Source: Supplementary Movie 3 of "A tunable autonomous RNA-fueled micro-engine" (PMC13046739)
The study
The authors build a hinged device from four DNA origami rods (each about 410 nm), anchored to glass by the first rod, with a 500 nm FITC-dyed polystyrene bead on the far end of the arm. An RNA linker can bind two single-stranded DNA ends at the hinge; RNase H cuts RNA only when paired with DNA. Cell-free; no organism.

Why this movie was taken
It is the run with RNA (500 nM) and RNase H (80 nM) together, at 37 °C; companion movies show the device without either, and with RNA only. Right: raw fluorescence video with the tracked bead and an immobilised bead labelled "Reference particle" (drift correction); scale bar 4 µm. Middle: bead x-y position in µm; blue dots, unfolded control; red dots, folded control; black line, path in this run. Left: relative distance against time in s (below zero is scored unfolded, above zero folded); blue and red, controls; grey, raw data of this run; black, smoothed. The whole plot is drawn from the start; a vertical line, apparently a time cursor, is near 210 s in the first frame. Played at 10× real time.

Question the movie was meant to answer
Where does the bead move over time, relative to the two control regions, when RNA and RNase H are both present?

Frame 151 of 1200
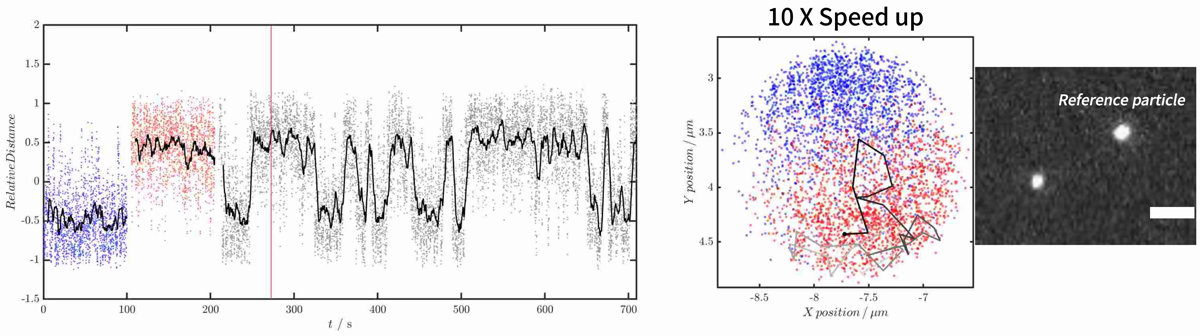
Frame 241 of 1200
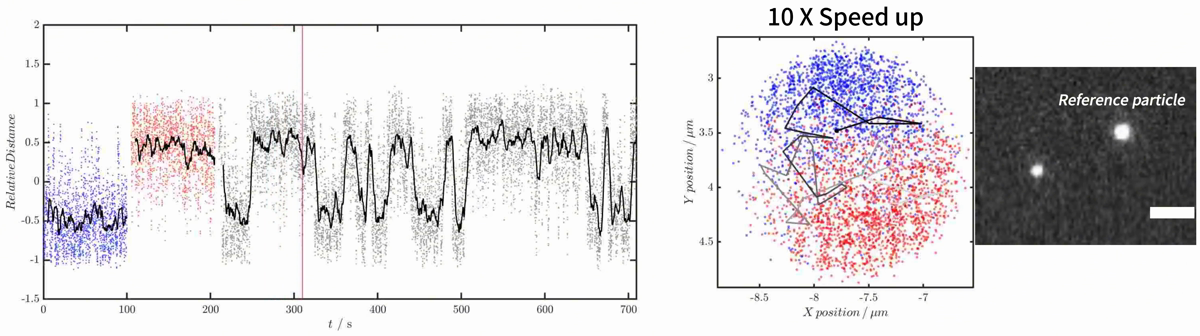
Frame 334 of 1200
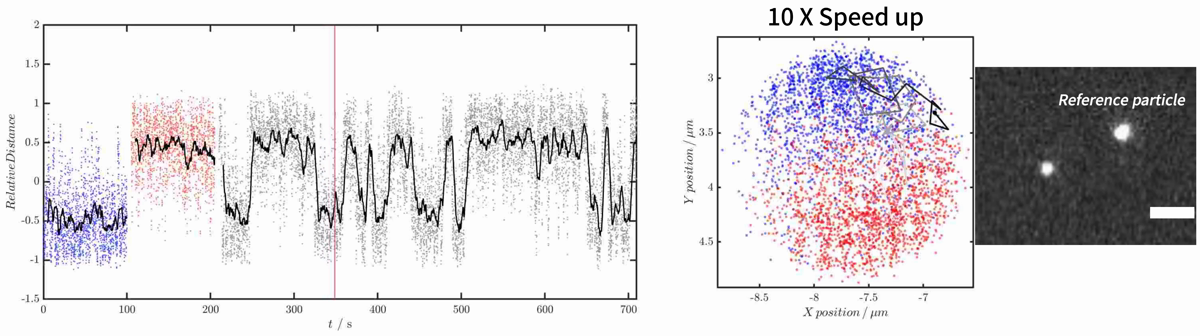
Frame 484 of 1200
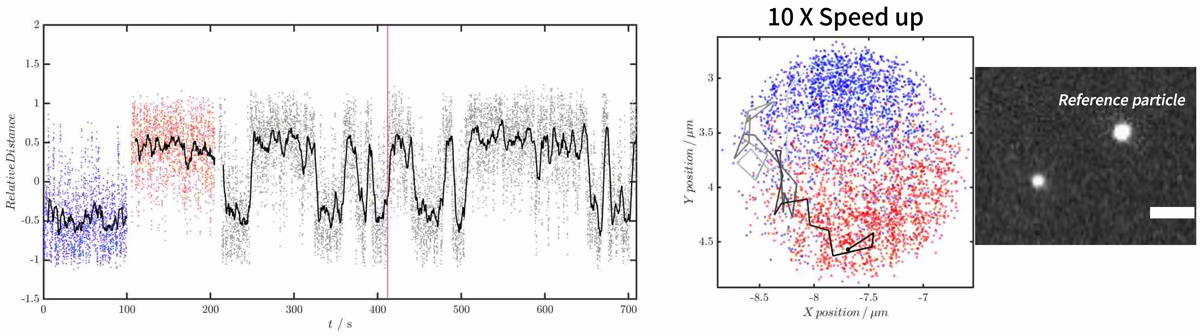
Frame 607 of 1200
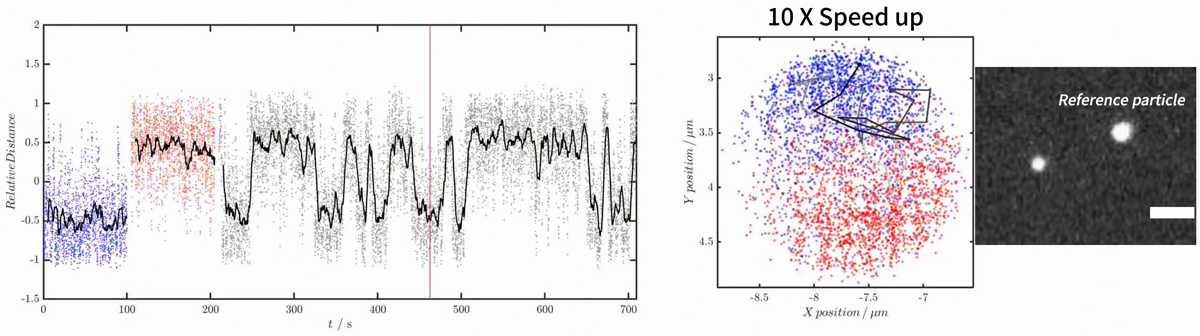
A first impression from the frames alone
Open times look too regular for single-step random capture, with a gap between about 3 and 12 s. Seen: the eight openings last roughly 34, 34, 13, 17, 36, 15, 18 and 26 s. Their spread is about 0.4 of their mean, whereas completed folds (about 78, 15, 7, 31, 12, 146 and 8 s) spread more than their mean. Established: a memoryless single step gives a spread near the mean and many short waits. With a mean near 24 s and brief openings under about 3 s going unscored, eight waits all above 12 s would occur by chance about 3% of the time; this is a post hoc estimate. Inference: there may be a refractory period or several steps in series, such as cut fragments leaving, one DNA end taking an RNA, and then the second end pairing. My earlier notes called the waits simply consistent with chance binding; this pattern questions that. Scoring by eye could also hide short openings.

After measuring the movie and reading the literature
Hinge open times show no proven gap
In this clip all eight clear openings of a DNA hinge last 12 seconds or more, but the paper's pooled data from about a hundred hinges include many openings of 3 to 12 seconds, so the apparent delay before closing is best explained by a small sample plus missed brief openings.

First, what is missing: the deciding test, open-time spread per engine from raw positions at several RNA concentrations, could not be run, and the best available substitute, the paper's pooled data, speaks against the claimed gap.

The first reader noticed that this hinge seems to wait a fairly constant time before closing again and never closes 3 to 12 s after opening. A dead time would mean something must be cleared before the next RNA can work.

The durations are right. A model trained on the two controls gave eight main openings of 12.0 to 38.3 s, CV 0.41, against 1.25 for seven folds. Spliced-in openings of 3.6 s or more were recovered at least 99% of the time. The list was incomplete, though: three brief unfolded visits were left out. One, near 588 s, lasts 2.4 to 3.3 s, while the folded control never exceeds 0.8 s. Counting all three, CV is 0.74.

The gap does not generalise. In the paper's pooled curve at these concentrations, about a fifth of openings that outlast 3 s end by 12 s; eight in a row would miss that window about 16% of the time (eye-read). The high-concentration run shows no lag, and 2 of 21 openings in the second engine fall inside the gap. The authors warn that smoothing hides short events and discuss the early rise with a reviewer. A slight early shoulder in pooled survival appears for folded times as well as open ones, so it points to shared scoring, not to closing chemistry.

Evidence against my reading remains. In both engines readable at the stated concentrations, openings are more regular than folds (0.41 against 1.25; 0.54 against 0.89). Memoryless switching scored through similar smoothing matches the opening spread in about 2-4% of runs for this movie and 1-7% for the other, and the open-fold inequality in about 1% and 2-4% (two-sided 1.5-1.7% and 6-9%). Both are chosen traces examined after the fact. Some of the paper's very short openings may also be threshold chatter. Pooling unequal engines could hide modest regularity within each.

Verdict: durations of eight openings in one engine confirmed; gap not general; low spread suggestive in two engines; refractory or serial steps untested here, although the authors' own model already contains serial steps.

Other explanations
(a) Several steps in series make each engine's openings modestly more regular than memoryless, and pooling unequal engines hides it (about 17%). For: low opening CV in 2 of 2 readable 500/80 nM traces, 0.41 and 0.54, against folds 1.25 and 0.89; by my reading of Supp. Fig. 11 the closing rate is about 0.026/s at 3-12 s and 0.038/s at 12-42 s; tau-O flattens near 27 s at high RNA. Against: two selected traces, post hoc; similar shoulder for folded times. No mechanism was tested.

(b) A true refractory gap of 3-12 s, for example while cut fragments leave (about 2%). Against: openings in that range in Fig. 2B (2 of 21) and in the pooled curves of Supp. Figs 6A, 11 and 12.

(c) Scoring artefact alone (about 6%). For: brief openings are hidden in the smoothed line, and hysteresis moves one opening to 9.6 s. Against: inserted 3.6-9.6 s openings are recovered at least 99% of the time.

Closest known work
PMC13046739 (opened; the source, and the only paper opened): same device and stated condition. Same: multistep closing and missed short events are discussed, and open times are plotted for thousands of events. Different: it finds excess short openings and a long tail, opposite to a gap. Left as new: only the unproven low within-engine CV of openings in two traces.

Seen only as search results, not opened: PMC5814849 (DNA bipedal motor stepping kinetics), PMC5508657 (miRNA-driven DNA walker), PMC9228586 (burnt-bridge ratchet theory). The search was limited.

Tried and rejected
Smoothing alone as the cause of the low opening CV: insufficient, 2-4% of simulated runs. Hysteresis scoring: moves one opening to 9.6 s, so the lower edge of the gap depends on method. Frozen video frames: none. Bead tracked independently against the reference: agrees with the plotted path, r = 0.81. Pooled shoulder as evidence for an opening-specific delay: withdrawn, since folded times show it too.

I also coded the authors' open-state model and got CV 1.02 at 500/80 nM, but I do not rely on it: my version gives CDF 0.59 at 22 s against about 0.74 drawn, and a mean of 125 s at 10 uM RNA where their simulation is near 7 s. Path-head tracking was not used for dwell times because the darkest point is not always the newest.

